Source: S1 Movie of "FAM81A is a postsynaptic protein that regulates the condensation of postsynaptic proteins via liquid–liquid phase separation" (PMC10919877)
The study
The authors compare published protein lists of the postsynaptic density (PSD), the protein-rich layer beneath the postsynaptic membrane of excitatory synapses, pick a little-studied protein from them, FAM81A, and examine its location, binding partners and role in cultured cells, brain tissue and in vitro.

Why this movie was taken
To follow FAM81A in a living neuron as it matures. Primary mouse hippocampal neurons were transfected with FAM81A-GFP (the tagged protein, expressed from a plasmid) and DsRed (a separate red fluorescent protein expressed in the same neuron). It is a single two-colour panel; the display colours are not stated, but presumably DsRed is red and GFP green, so overlap looks orange to yellow. Images are maximum-intensity projections of 21 z-slices (60x objective), one every 30 min, from day 16 to day 18 in culture. The printed clock runs from 00:00 to 48:00, read as hours:minutes. Frames may be repeated in the file. No scale bar is visible in the frames shown. The paper discusses soma, dendritic shafts and dendritic spines.

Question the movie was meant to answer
Where in the neuron is FAM81A-GFP found, and does its distribution change or stay the same over two days?

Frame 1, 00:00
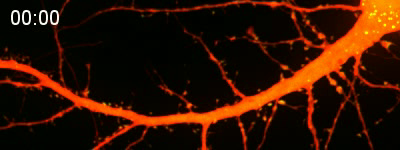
This mouse hippocampal neuron, probably a pyramidal cell, gathers excitatory input on its dendrites. A thick main dendrite leaves the soma and gives off thinner branches, which carry small protrusions. Many are probably spines, the usual sites of excitatory synapses. Beneath the spine's membrane, the PSD's scaffold proteins hold glutamate receptors opposite the transmitter release site. Those proteins exchange continually with pools in the shaft, so a synapse can keep its composition while its molecules turn over. At day 16 in culture, such neurons typically have many synapses but are still maturing.

DsRed fills the cytoplasm and serves as a volume reference, so a raised GFP-to-DsRed ratio marks places where FAM81A-GFP concentrates beyond simple filling. The recording asks whether those places persist for two days.

FAM81A-GFP already occupies several compartments. A diffuse pool fills the soma and thick dendrite, while discrete GFP-rich puncta crowd the soma and thin out along the proximal shaft. These could be protein condensates, vesicle-associated protein or a product of overexpression; projection through depth cannot place them inside the cell. Many protrusion tips along the dendrites are GFP-rich relative to their parent branches, consistent with enrichment in spine heads, although no PSD marker confirms synapses here.

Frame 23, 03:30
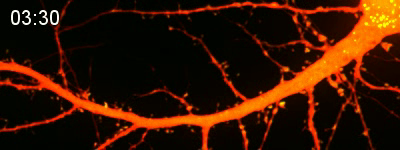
The neuron keeps FAM81A-GFP in the same compartments while the structures carrying it are remodelled. Many protrusion tips stay GFP-rich, including the large bulbous ones by the proximal dendrite, which persist despite changes of shape. This fits retention by binding partners in spine heads, though exchange of individual molecules is invisible here.

In the shaft, the GFP puncta take up a new arrangement at each half-hour, so they are not fixed to one site. Transport or diffusion of particles, or assembly and dissolution, could each explain this; sampling is too sparse to tell. Those in the soma also rearrange and look more crowded by 03:30.

Thin branches are exploring: one mid-dendrite branch swells at its tip, sends out a fine extension and then shortens. Flared, growth-cone-like swellings appear briefly, and several are DsRed-rich with little GFP. FAM81A-GFP therefore does not accumulate in every small swelling, which strengthens the case for selective enrichment at spine-like tips.

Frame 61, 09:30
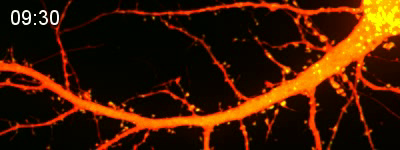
The neuron is accumulating FAM81A-GFP throughout, most obviously as puncta in the soma. They become larger and denser over these six hours until by 09:30 they nearly merge, and brighter puncta now extend farther into the proximal shaft. The diffuse GFP signal rises too, by about a quarter along the main dendrite, despite a one-time-point dip everywhere at 08:30 that is probably an acquisition fluctuation. DsRed is close to its display maximum there, so the rise is read from GFP itself. The plasmid is probably still driving synthesis, and a rising concentration could push more protein into condensates. Aggregation, or build-up on vesicles or in degradative compartments, would look similar.

Spine-like heads brighten roughly in step with the shaft, by about a third, as if they fill from the same growing pool. The large GFP-rich head beneath the dendrite stays GFP-rich throughout, even as a fine process extends and retracts from it, so retention there doesn't depend on a fixed outline.

Meanwhile, a flared, DsRed-rich process appears at a branch base by 07:30 and then seems to advance along the shaft toward the soma, again without concentrating FAM81A-GFP. The mid-dendrite branch shortens, regrows and now forks, with a swollen, DsRed-rich tip.

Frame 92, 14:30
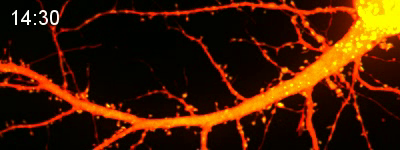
The neuron keeps loading its soma and the adjoining dendrite with FAM81A-GFP puncta. The soma becomes an almost continuous GFP-rich mass, and larger puncta crowd the base of the main dendrite, especially from 13:00. This fits ongoing synthesis outpacing clearance, although near-saturated signal in the soma now prevents puncta from being counted. Farther along the shaft, puncta still change position at each sampling, so they remain mobile or short-lived.

The large bulbous protrusions beneath the dendrite remain GFP-rich for all five hours while their lobes change shape. Many smaller tips do too, so enrichment outlasts local remodelling.

The mid-dendrite branch loses its DsRed-rich tip by 10:00, then fine extensions come and go. Near the far end of the upper dendrite, a DsRed-rich swelling is present at 13:00 but gone by 13:30; its thin connecting process looks thicker by 14:30. Another frayed, GFP-poor process now lies beside a descending branch. These may be travelling growth-cone-like actin waves or passing axonal growth cones.

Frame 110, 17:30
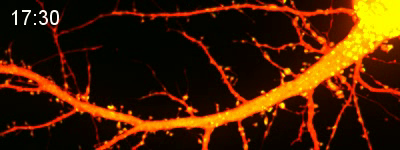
The neuron keeps FAM81A-GFP in its spine-like heads while puncta stay dense in the proximal dendrite. The large head beneath the shaft and the lobed protrusions near the soma are GFP-rich at every half-hour, despite small changes of shape. At 17:00 the diffuse GFP signal drops by about a quarter along the whole shaft, then recovers by 17:30 to slightly above its earlier level. That is too uniform and too brief for protein turnover, so it is probably an acquisition fluctuation, yet heads and puncta still stand out against it.

Puncta at the dendrite's base keep rearranging, but farther along the shaft one large GFP spot, beside a stubby protrusion, has held its place since about 15:00. It may be an anchored assembly or a spine head projected over the shaft, so not every shaft spot is mobile.

Fine processes remain exploratory. The GFP-poor process beside the descending branch lengthens by 15:00, pulls back, flares again at 16:30, then is slender with a divided tip by 17:30. Repeated extension and collapse in one place fits local actin-driven protrusion better than a passing growth cone. A process farther along the dendrite lengthens with a swollen tip by 15:00, then stays extended but thinner.

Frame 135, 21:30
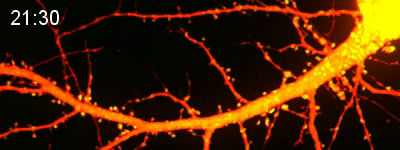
The neuron is now loading FAM81A-GFP into its spine-like heads faster than into the shaft. Heads that were already GFP-rich when recording began brighten by nearly a fifth between 17:30 and 21:30, while the diffuse signal in the mid-dendrite rises only a few percent. Until now the two had risen almost together. DsRed in those heads hardly changes, so swelling alone is an unlikely cause. More binding sites as spines mature could draw the protein in; hippocampal spines are known to develop from filopodia-like protrusions into mushroom shapes with a PSD at the tip [PMC4090192]. Retained trafficking compartments could look similar. The large heads beneath the dendrite keep nearly the same places, and a fine process running from one of them to a neighbouring branch persists, so that contact is steadier than the earlier extensions and retractions.

The soma is now saturated, so further build-up there cannot be judged. Puncta remain dense and irregular in size at the dendrite's base, and rearrange without clear net spread along the shaft.

Fine processes still explore. A slender process near the distal branch point thickens toward its tip by 20:00, then thins again, and the mid-dendrite branch repeatedly lengthens and shortens, ending extended at 21:30. The looped protrusions near the dendrite's base keep their outline.

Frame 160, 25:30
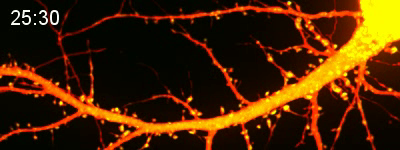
The neuron holds FAM81A-GFP at spine-like heads for four more hours and adds to them, while the puncta in its dendrite are reshuffled. Heads brighten by roughly a tenth, many along the distal shaft now looking plump and strongly GFP-rich. The chain of lobed protrusions below the dendrite's base stays GFP-rich at every sampled time, although its lobes shift and round up. Retention therefore doesn't depend on a fixed head shape, as expected if binding partners hold the protein.

In the adjoining shaft, most puncta differ in position and size at each sampling. The diffuse GFP signal continues its slow climb, and the increase now reaches the distal dendrite, as expected if protein made in the soma keeps spreading outward.

Fine processes again extend and withdraw. By 22:00 the slender process near the distal branch point reaches toward the upper dendrite, where a brief swelling coincides with its approach. It still curves that way at 23:00 but is straighter and shorter by 24:00. This is probably an actin-driven search without a lasting contact, although projection cannot show whether they touched. The mid-dendrite branch also extends fine processes and remodels its tip.

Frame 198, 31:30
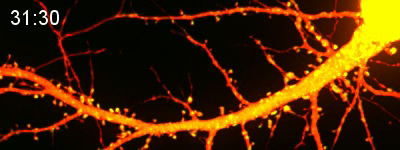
The neuron keeps FAM81A-GFP in individual spine-like heads around the distal branch point for six more hours. Two heads beneath the shaft and those at the foot of the slender upright process stay GFP-rich at each sampled time, with only small changes of shape, so retention isn't confined to the large proximal protrusions.

A GFP-poor process flares beside those upright-process heads by 27:30, reaches along the shaft away from the soma by 29:30, then pulls back. FAM81A-GFP stays in neighbouring heads, again separating spine-like enrichment from exploratory growth. The mid-dendrite branch redistributes its growth: its long side tip shortens, while a faint filament becomes a thicker, swollen-tipped twig by 30:30. This is probably a filopodium filling with cytoplasm, perhaps consolidating into a branch.

Bright puncta now also become more frequent along the next stretch of shaft beyond the crowded base, still mobile or short-lived. The diffuse GFP pool beyond the base stops climbing at about 30:00, having risen since recording began, which suggests that supply and clearance are coming into balance there.

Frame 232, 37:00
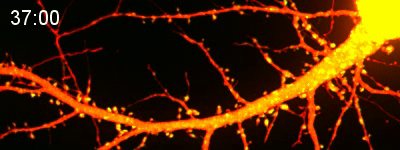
The neuron keeps FAM81A-GFP concentrated in established heads beneath the proximal dendrite while small processes grow around them. The large head connected to a neighbouring branch stays GFP-rich at each sampled time, and its fine connecting process remains in place. A nearby suspended head is more DsRed-like at 31:30 but GFP-rich from 32:30 onward, whereas its smaller neighbour fluctuates and looks GFP-poor at 37:00. Enrichment is therefore not equally steady in every protrusion. Exchange with the shaft could cause this, but so could changes in head shape or focus.

Beside that connection, a short GFP-poor process lengthens by 35:00 and changes shape at 36:00. On the mid-dendrite branch, a small stub between the upright twig and the large head shoots up into a long process at 34:00 and is a stub again by 34:30, while the twig itself persists. Such rapid, reversible growth probably reflects continued actin-driven exploration. Proximal-shaft puncta keep rearranging. Farther out, the diffuse pool dims slightly while heads hold their signal on average, as expected if the protein is retained there rather than simply following the shaft.

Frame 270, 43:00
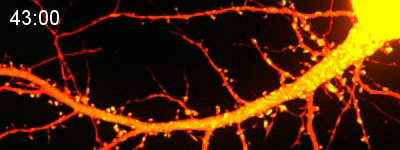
The neuron maintains FAM81A-GFP at established sites even on its thinnest branches, while the proximal-shaft puncta keep turning over or moving. On one thin branch below the dendrite's base, a GFP-rich swelling holds nearly the same place at every sampled time. A fainter spot on the neighbouring branch persists less evenly. Such swellings could be spine heads projected over the branch or local accumulations within it, so not every stable enrichment can be called postsynaptic. The large lobed head nearby and a spine-like head on the thicker descending branch also remain GFP-rich, whereas small protrusions beside the latter change shape.

The puncta at the dendrite's base differ in size and arrangement each time, and stay densest near the soma. They contrast with these longer-lived sites, probably reflecting weaker anchoring or ongoing transport.

On the mid-dendrite branch, the thin arm pointing away from the soma thickens at 40:30–42:00, probably as cytoplasm fills it, without a matching gain in FAM81A-GFP. It is thin again at 42:30, so the filling is reversible.

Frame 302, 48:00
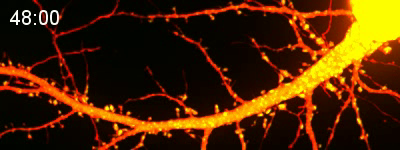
The neuron ends the two days with FAM81A-GFP still concentrated in many spine-like heads, though retention at individual sites is not absolute. The stubby protrusion on the main shaft keeps its GFP-rich tip at every sampled time. Of two heads hanging beneath the shaft nearby, the elongated one loses much of its GFP relative to DsRed from 47:00, and both are small by 48:00, while the head just above them stays GFP-rich. On the mid-dendrite branch, a once round, GFP-rich head also becomes flatter and more DsRed-like around 46:00, then partly recovers. Shrinkage, loss of FAM81A-GFP or a focus change could explain these.

The large GFP spot over the shaft, next to the stubby protrusion, still holds its place, and a few others along the shaft do too, amid puncta that rearrange. They may be anchored assemblies or spine heads projected over the shaft.

Overall, the set of occupied places persists, but the amounts do not: since 00:00 GFP has risen in soma, shaft and heads, and the heads have gained on the shaft. That is consistent with anchoring at spines, in one overexpressing neuron without a PSD marker.

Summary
This neuron carries its excitatory synapses mainly on dendritic spines, where binding partners can hold a protein in place while the dendrite remodels. FAM81A-GFP occupies spine-like heads, a diffuse pool and bright puncta from 00:00. It then accumulates: the soma is almost continuously GFP-rich by 14:30 and saturated by 21:30, and the diffuse signal in the mid-dendrite climbs about 70–80% until roughly 30:00, then levels off. Bright puncta crowd the dendrite's base by 14:30 and become common farther along by 31:30–48:00. Most probably, synthesis from the plasmid outpaces clearance at first. Spine-like heads brighten in step with the shaft until about 17:30, then gain on it: the head-to-shaft GFP ratio rises from about 0.6 to nearly 0.8 by 25:30. Many heads stay GFP-rich throughout, although a few fade near the end. GFP-poor processes extend and retract nearby, probably driven by actin. Most shaft puncta rearrange between samplings, so they are mobile or short-lived, but a few spots hold their place from about 15:00–22:00 onward.

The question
The movie answers this partly. FAM81A-GFP is present in the soma, dendritic shaft and spine-like protrusions, and is enriched over DsRed in many heads and in puncta (00:00). The places are broadly stable, because the same heads are GFP-rich at 14:30, 21:30, 37:00 and 48:00. The amounts are not: soma, shaft and heads all gain GFP, and the heads gain most relative to the shaft after 17:30. There is no synaptic marker, the soma saturates, DsRed is near its display maximum in thick dendrites, and this is one overexpressing neuron. The movie therefore cannot prove postsynaptic location, measure how fast molecules exchange, or show that endogenous FAM81A behaves likewise.

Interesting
1. Puncta crowd the soma first, then the shaft progressively farther from it. They could be condensates that form as concentration rises, vesicle-bound protein or degradative aggregates. The paper's movies of FAM81A-GFP in HEK293T cells show both rounded spots that rearrange within minutes and a large irregular assembly that keeps its shape, so neither reading can be dismissed. I am confident of the spread, but not of its cause. Photobleaching recovery, endosome and lysosome markers, and tagging the endogenous gene would separate these.

2. Some exploratory processes seem to become branches. The upright process near the distal branch point withdraws by 13:00, regrows by 15:00 and then stays to 48:00, and the frayed process beside a descending branch (14:30) is followed by a slender side branch (17:30–48:00). Stabilising contacts might select them; I am confident of the persistence. Faster imaging with actin, microtubule and presynaptic markers would test this.

3. Heads gain FAM81A-GFP after 17:30 while their DsRed hardly changes. Spine maturation adding binding sites could explain this, but so could slow filling of heads from the enlarged pool or an effect of overexpression. Retention also differs: most heads hold their GFP to the end, while a few become weaker by 46:00–48:00, where focus could contribute. Synaptic proteins are known to exchange continually with extrasynaptic pools [PMC3409177], so the content of a head need not be fixed. Imaging with labelled PSD-95 while altering activity, then measuring each spine's GFP-to-DsRed ratio, would test the link to synapse growth.

